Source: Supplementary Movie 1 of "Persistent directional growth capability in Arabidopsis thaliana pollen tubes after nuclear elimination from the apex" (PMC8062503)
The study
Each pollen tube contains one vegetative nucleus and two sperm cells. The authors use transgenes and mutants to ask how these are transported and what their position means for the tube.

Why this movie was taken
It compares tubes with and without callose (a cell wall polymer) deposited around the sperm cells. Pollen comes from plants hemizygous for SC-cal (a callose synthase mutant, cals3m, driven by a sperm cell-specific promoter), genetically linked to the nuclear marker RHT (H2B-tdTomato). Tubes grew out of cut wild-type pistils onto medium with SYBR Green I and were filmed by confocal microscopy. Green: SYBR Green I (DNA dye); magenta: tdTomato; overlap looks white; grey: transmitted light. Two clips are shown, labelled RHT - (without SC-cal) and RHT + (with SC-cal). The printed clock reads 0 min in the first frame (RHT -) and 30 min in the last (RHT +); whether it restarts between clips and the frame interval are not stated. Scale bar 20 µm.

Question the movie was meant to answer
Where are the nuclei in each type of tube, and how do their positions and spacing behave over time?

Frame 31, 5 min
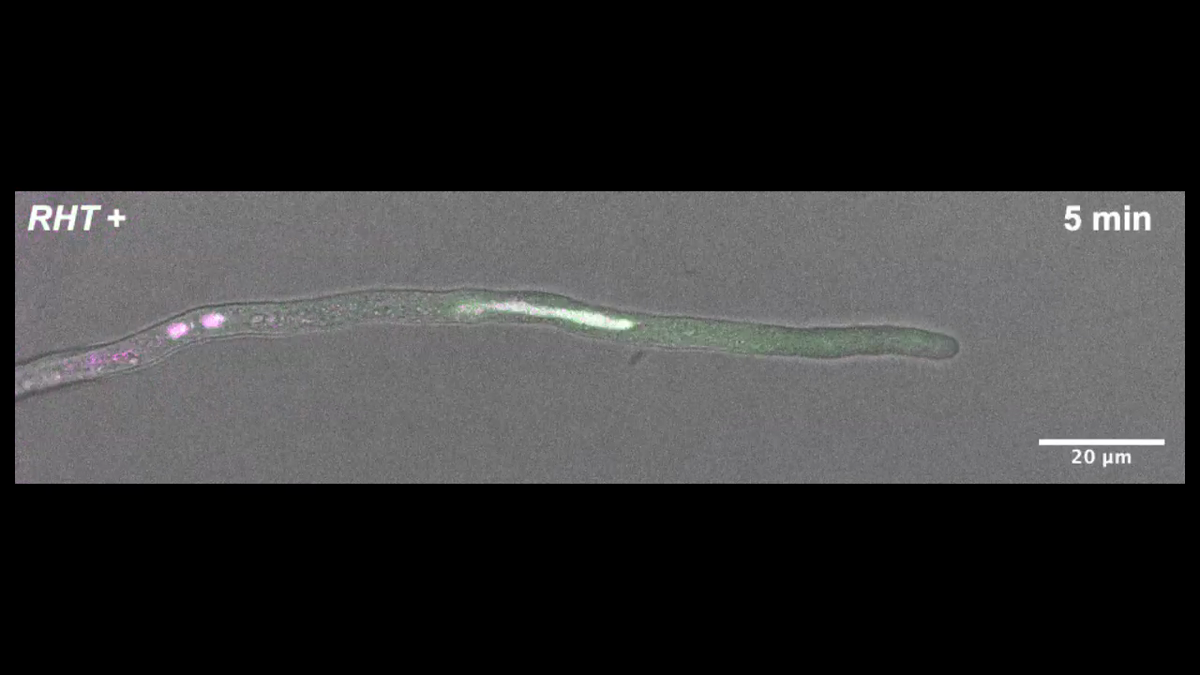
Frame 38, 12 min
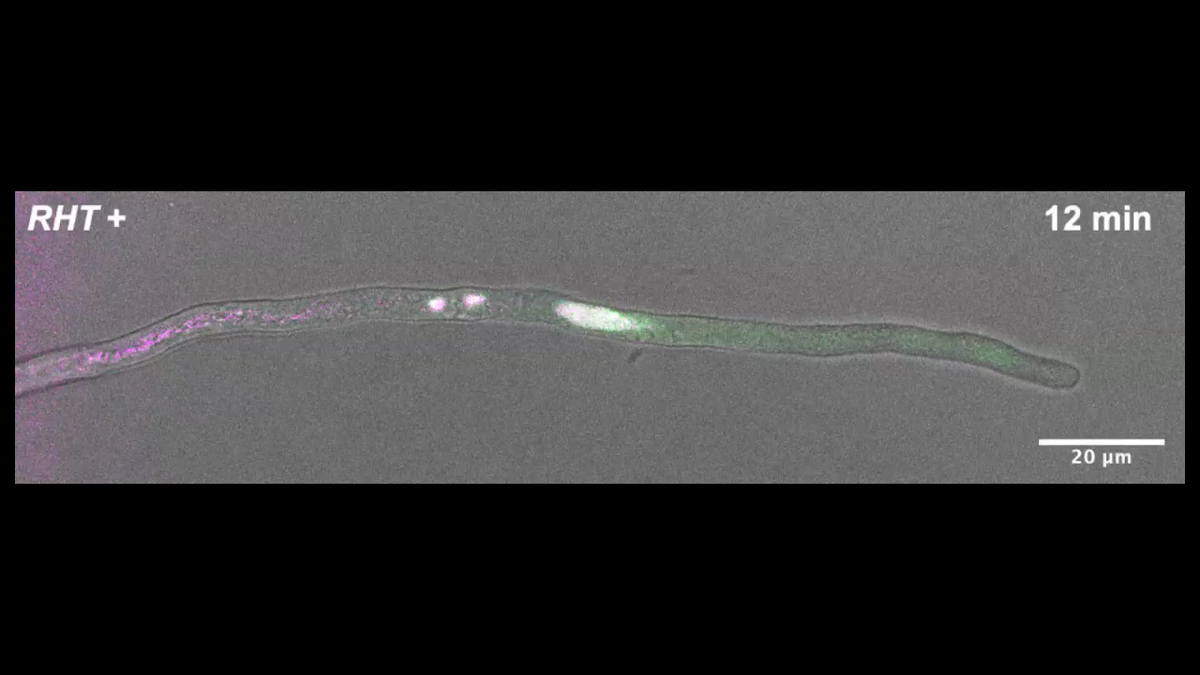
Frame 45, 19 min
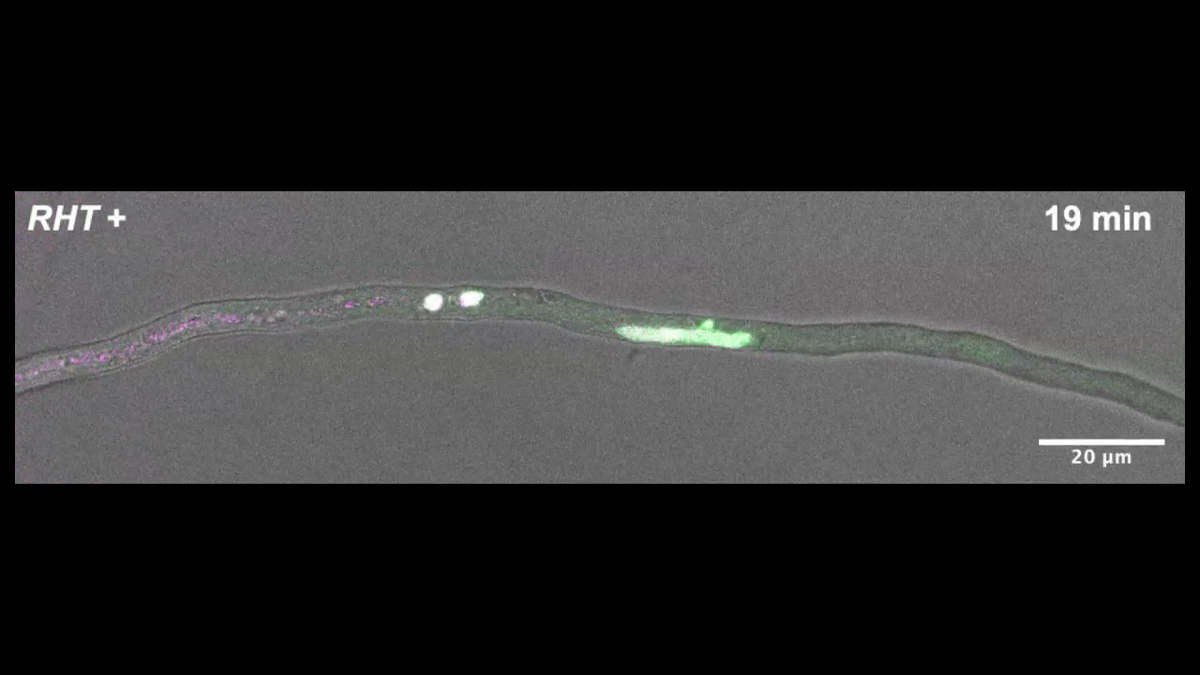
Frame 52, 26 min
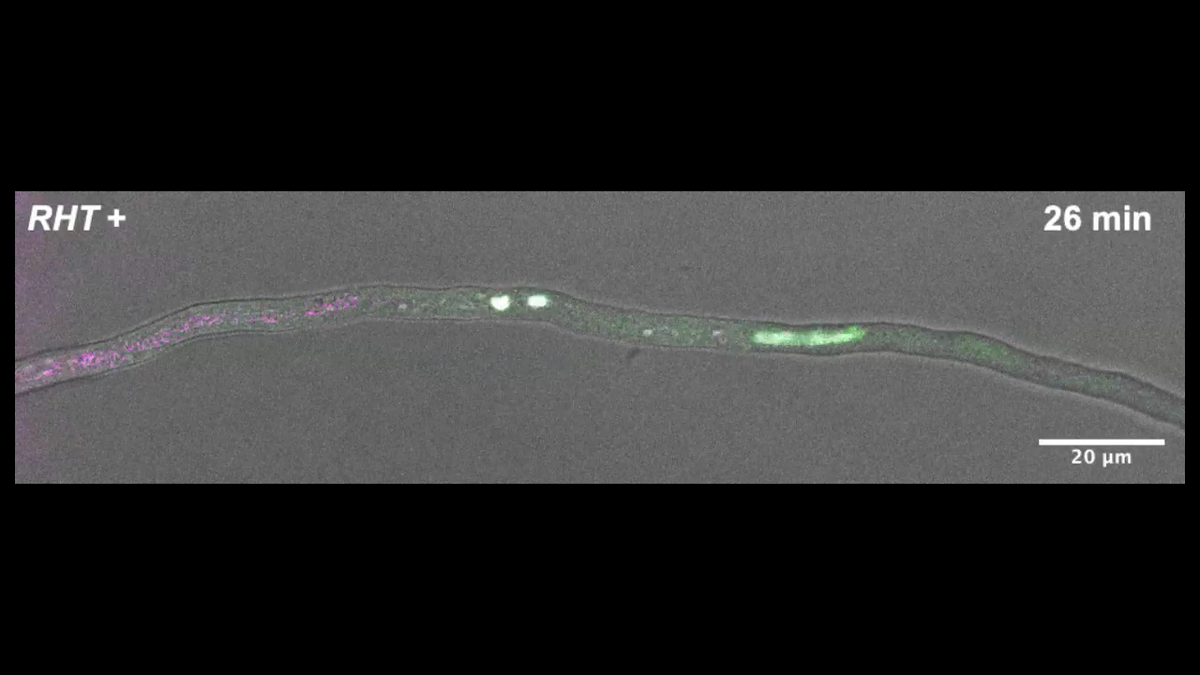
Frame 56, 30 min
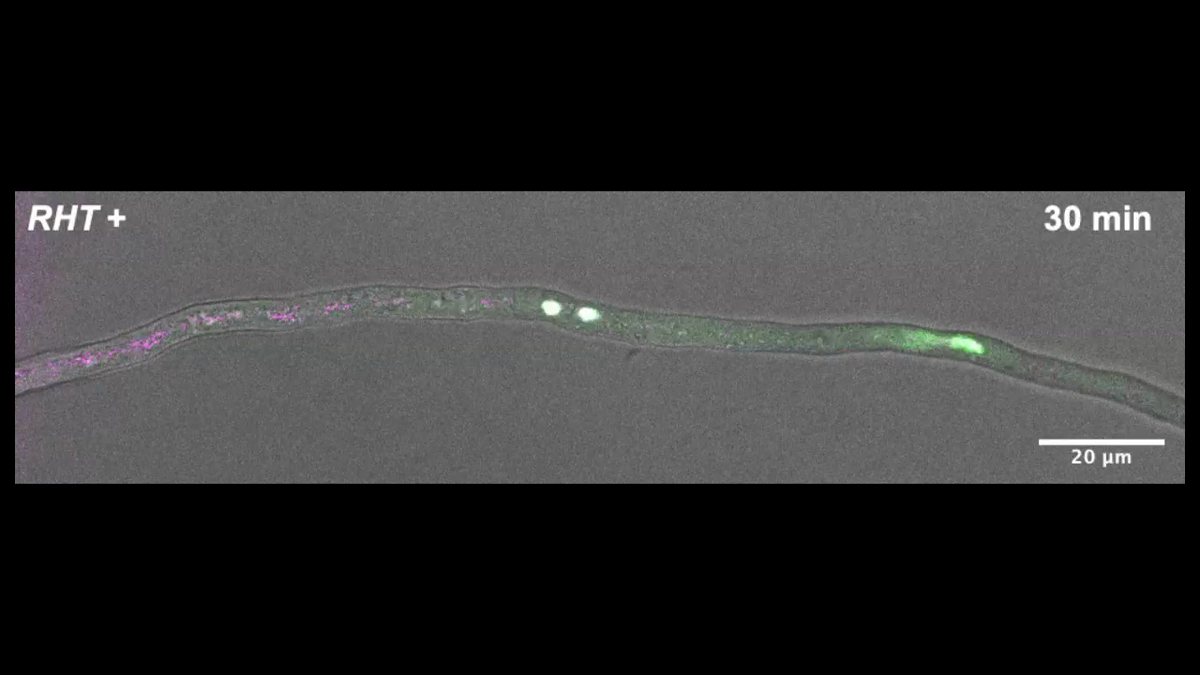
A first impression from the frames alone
The separated sperm pair changes from a long forward run to confined shuttling while the nucleus moves on. Seen: the lead sperm nucleus gains roughly 60 µm from 0 to 11 min. From 11 to 30 min it shuttles within a window of about 20 µm and nets only about 16 µm, while the nuclear front gains about 50 µm. The equal totals over 2-30 min in the summary hide this two-phase course. Inference: sperm transport may weaken with time, for example as callose builds up or as the pair falls into a more basal flow region; local geometry is another cause.

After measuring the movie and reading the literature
Sperm run then shuttle, as in control tube
In one callose tube the sperm pair ran forward and then shuttled in place while the nucleus went on, but the normal tube in the same movie shows a shuttling phase nearly as long, so nothing here shows that sperm transport fails with time.

A pollen tube carries two sperm cells behind a large vegetative nucleus. In one callose (RHT+) tube the reader saw the sperm pair run for 11 min and then shuttle while the nucleus went on. Tracking confirms this course: +59.8 µm in 0-11 min, then +15.7 µm inside a 20.2 µm window to 30 min, while the front of the nucleus gains 54 µm. Drift is at most 1.2 µm. Whether these are two real states is unproven: an unbiased change-point test gives p=0.12, and a shuffle test of confinement is positive at 20.5 and 25 µm but not at 15 µm.

The proposed meaning, transport weakening with time, is not supported. The normal tube in the same movie runs 35 µm in 5 min, nets -3 µm within 15.7 µm for 13 min, then runs another 29 µm. A stay of at least 15 min within 20.5 µm occurs in 2 of 4 tubes: 1 of 2 with callose (20 min) and 1 of 2 without (16 min). In Supplementary Movie 2 the longest stays are 9 and 7 min. So the control precedent rests on one tube, and the phase is slightly longer with callose in both movies. Step size in the callose tube does not fall after 11 min, its last step ties its largest, and net sperm speed matches the control in each movie.

What differs is coordination. Sperm and nucleus steps correlate at 0.21 with callose and 0.78 without in Movie 1, and at 0.41 and 0.71 in Movie 2, where the intervals overlap; the gap varies more with callose in both. The normal pair pauses with its nucleus; the callose pair pauses alone. This is the paper's own conclusion of lost tethering.

Figure 3g already shows this tube's run and shuttling as a kymograph, 3f the control's pause, and 3i the changing gap; the text notes only a fluctuating distance. Back-and-forth sperm movement with pauses, kept after the germ unit falls apart, is reported in PMC7921805, and oscillation of the unit with streaming in PMC11211427.

Untested: all mechanisms. Callose is not imaged here, though it is present already in mature pollen. Across many tubes callose does strand sperm near the base, so a slow failure in other tubes or over hours is not excluded. Meeting the nucleus or a shallow bend may have ended this run. The finding is real as a description of one tube, ordinary in kind and already plotted.

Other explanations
1. Sperm transport weakens with time as callose builds up, about 10%. For: mean speed falls; across many tubes SC-cal sperm end up basal (68-79%), and these movies necessarily show the minority with sperm still near the nucleus. Against: RHT- does the same; step size unchanged; Movie 2 RHT+ sperm travel 132 µm and resume; callose is already present in mature pollen (Supplementary Fig. 1). Not testable here: callose is not imaged, one 30 min clip.
2. The run ends when the pair catches up with the VN, about 10%. For: timing (distance to VN centre falls from about 50 to 14-20 µm by 10-14 min; plotted gap under 10 µm). Against: shuttling continues after the gap reopens to about 40 µm.
3. Local geometry (shallow bend), about 6%. For: location. Against: the VN passes it and the pair crosses at 30 min. One tube cannot separate it.
4. More basal streaming zone, about 4%. Not testable: tip leaves view near 18 min.
5. Drift, splice or focus: excluded as the cause.

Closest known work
Nearest: PMC7921805 (opened, passages). Arabidopsis sperm make forward and backward runs with pauses; its Fig. 1A caption describes movement back and forth between two lines and standing still for several minutes, and dissociated sperm keep the pattern. Same: run, shuttle and pause, also without the germ unit. Differs: no SC-cal, much slower net speed (7 µm/h), dissociated sperm there moved singly. Left as new: only the single SC-cal track, already plotted in the source.
PMC11211427 (opened, passages): oscillating VN and germ unit, tied to streaming and microtubules/kinesin; VN tracked, no callose.
PMC8062503 (source, opened): Fig. 3f-i plots these tubes.
PMC9729840 (opened, passages): same group; cites basal SC-cal sperm, no track analysis in the passages read.
PMC11286290 (not opened, abstract opening only): germ unit association.

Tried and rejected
Stage drift, corrected both ways (no change). CUSUM change point (not significant). Confined-window shuffle test at 15, 20.5 and 25 µm in four tubes (Movie 1 tubes p=0.01-0.05 at the two larger sizes, none at 15 µm; Movie 2 none). Loss of step size (not found). Contact with the VN as cause of the whole phase (gap reopens while shuttling goes on). My first draft called the last 14 µm step second largest; it ties the largest.

